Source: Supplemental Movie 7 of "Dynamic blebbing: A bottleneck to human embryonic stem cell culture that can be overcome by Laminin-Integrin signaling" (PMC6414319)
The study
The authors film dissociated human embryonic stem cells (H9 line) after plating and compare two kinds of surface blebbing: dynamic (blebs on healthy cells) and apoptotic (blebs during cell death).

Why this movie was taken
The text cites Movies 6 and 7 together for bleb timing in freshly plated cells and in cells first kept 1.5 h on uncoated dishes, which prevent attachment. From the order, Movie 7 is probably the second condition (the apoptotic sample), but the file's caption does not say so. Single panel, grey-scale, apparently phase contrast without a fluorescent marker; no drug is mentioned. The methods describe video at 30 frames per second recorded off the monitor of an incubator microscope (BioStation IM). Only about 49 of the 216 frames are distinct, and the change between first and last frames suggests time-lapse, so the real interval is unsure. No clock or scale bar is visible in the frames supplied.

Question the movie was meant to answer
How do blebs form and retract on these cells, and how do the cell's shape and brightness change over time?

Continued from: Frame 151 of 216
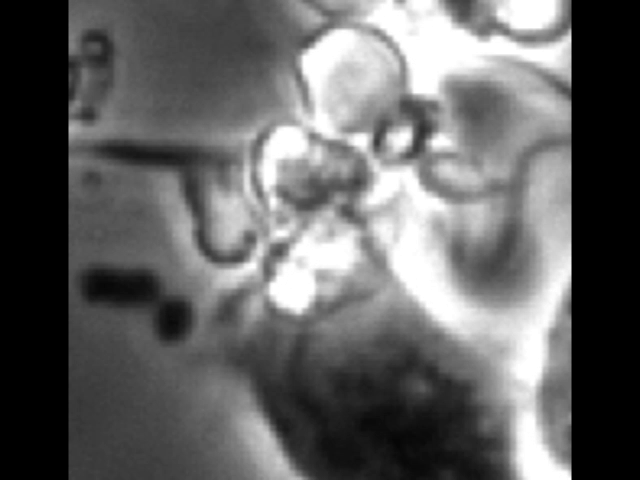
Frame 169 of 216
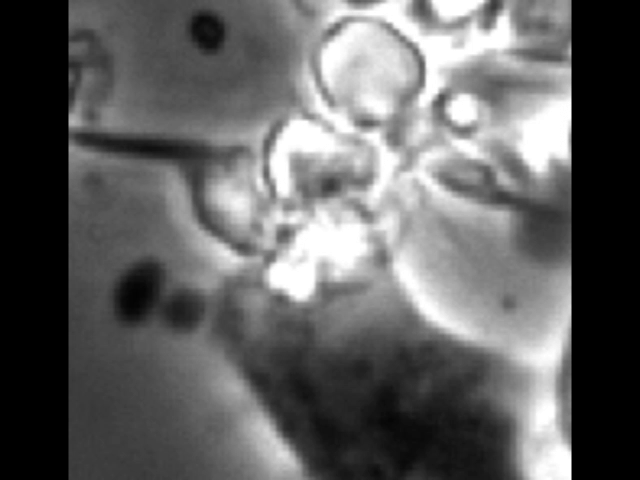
The spread neighbour is probably contracting back from its broad, thin state. Its wide margin first draws back, then a dark, tapered strip forms beside it and lengthens toward the cells. Within the last recorded step a bright area returns behind the strip, perhaps as cytoplasm gathers into a thicker body. That would make my earlier membrane-failure reading less likely, though another cell moving in could look similar. The small sphere between the cells opens into strands, and a bright-centred sphere then appears nearer this neighbour. It may be a new bleb, but its owner is still unclear.

The central cell changes more slowly. Its flank lobe goes from a rounded U to an angular, then slanted wedge whose lower edge meets the core, so membrane tension or partial adhesion may now shape it more than internal pressure. Bright material at its lower end spreads into one larger, irregular patch, probably as dense contents redistribute. It neither rounds up nor visibly fragments. Apoptosis remains plausible, but a free dark sphere arriving beyond the thin process was not seen leaving it.

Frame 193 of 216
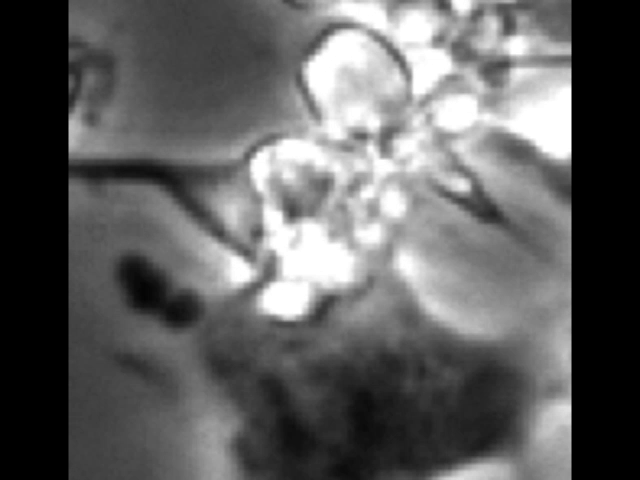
The central cell's flank looks increasingly governed by tension. The wedge-shaped lobe straightens into a thin triangular web whose lower edge runs without a break into the long dark process. That fits membrane and actin stretched between an attachment and the contracting core, so the lobe no longer behaves like a pressurised bleb. Together with the earlier outward growth of its tip, the unbroken edge suggests that the process belongs to this cell, though its far end is out of view and a neighbour could be pulling on it.

On the opposite side, the core's margin holds until it gives way, within one recorded step, to a cluster of small bright spheres, which then persists. The core narrows and its bright lower end rounds into a smooth lobe. Many small blebs or fragmentation would both fit, so apoptosis gains support, but none of the spheres is seen drifting free.

Beside the spread neighbour, the bright-centred sphere flattens and then a larger, rounder one appears, as in bleb turnover. The tapered strip sharpens into a pointed spindle around its inclusion, suggesting pulling on an attachment. The free dark sphere beyond the process has gone, consistent with drifting debris.

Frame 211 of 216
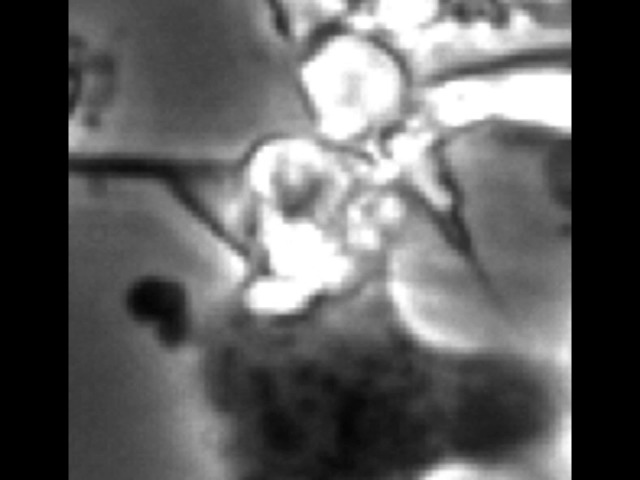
The central cell has almost stopped reshaping. Its web and long process stay taut in the same positions, so tension and attachment probably hold it rather than bleb pressure. The small spheres on the opposite side regroup slightly but stay with the core, and the bright lower lobe flattens against the mass above it. Lost bleb cycling in a condensed, irregular cell supports late apoptosis, but a cell held by tethers could look similar. Sustained brightness argues against lysis, and nuclear fragmentation is not shown.

The neighbours remain active. The spindle swings steadily toward the dark clump and its bright inclusion elongates, as if it is being pulled between attachments. The sphere beside it lasts one step, then joins the adjacent bright mass as one elongated body, either a bleb taken back or two cells meeting. A dark-rimmed sphere appears against the rounded cell and shifts, then only its dark edge remains; a bleb and a passing cell both fit. The free dark pair merely tumbles, as debris would.

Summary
A dissociated human embryonic stem cell loses its neighbour contacts. From other work, this raises ROCK-driven myosin contraction, which pressurises the cytoplasm and pushes out blebs where membrane or cortex gives way. The movie holds only 36 distinct images and no clock, so times are frame numbers. At frames 1-19 the cell is round and phase-bright, with probable end-on blebs. At 25-43 a broad lobe, then two profile blebs, appear and are withdrawn; the bright body loses about a quarter of its area when the lobe forms and regains most of it as the cell rounds up. From 49 blebbing escalates, and by 61-73 a mottled core carries large, longer-lasting spheres. A large bright body lies below the core (61-85), a bright mass covers the core (91), and a bright body then sits on its other side (97-103). This may be a separate rolling cell, or even part of the original one, so identity is not secure through 61-103. The core then narrows (121), while its flank blebs divide and fuse into one lobe (109-151). A process grows outward beside that lobe (121-157), the lobe becomes a taut web joined to it (169-211), and the core ends irregular, bright and nearly still. Shrinkage with persistent blebs suggests apoptosis but does not prove it.

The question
The movie answers partly. Shape and brightness are clear: a round cell with a bright periphery (1, 43) becomes a lobed, mottled core (61-73), then a smaller, irregular, bright-clumped body (121, 211), if it is the same cell. Bright material shifts and concentrates rather than fading for good, which argues against early lysis. Bleb formation and retraction are seen only as before and after: lobe out at 25, mostly back at 31, blebs gone by 37, new ones at 49. Later blebs last longer, dividing and fusing instead of withdrawing (109-151, eight images). Two other movies of the paper carry clocks with one image every 1 or 2 min; if that held here, these blebs would far outlast the 1-2 min retraction described for blebs elsewhere (PMC4632591). Growth and retraction rates cannot be measured. Movie 6, probably the freshly plated sample, differs: its cells still carry blebs that change from image to image at its end. No sphere was seen shed; the free dark pair was probably beside the cell from the start. Nuclear fragmentation was not shown.

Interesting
1. The flank lobe changes from a rounded bleb to a taut web continuous with a long process (151-211). The process's tip advanced away from the cell (121-139), so this cell probably extended it, as in late attachment; a dying cell held by a neighbour or by fibres remains possible. The shape change is clear; its cause is not. Paxillin and membrane labels, an annexin V or caspase reporter, and laser cutting of the process would test this.

2. The flank bleb notches into two spheres, which then fuse without being shed (109-151). The cortex may be too weak to retract blebs yet able to reshape them. I am moderately confident of the fusion, less of the mechanism. LifeAct and myosin light chain imaging, with acute ROCK inhibition, would test it.

3. A bright neighbour thins and spreads (151), then probably thickens again (169), so cells in one field may take different paths. Confidence is low because cells overlap. Single-cell membrane labelling with a caspase reporter and a membrane-integrity dye would separate recovery from replacement by another cell.

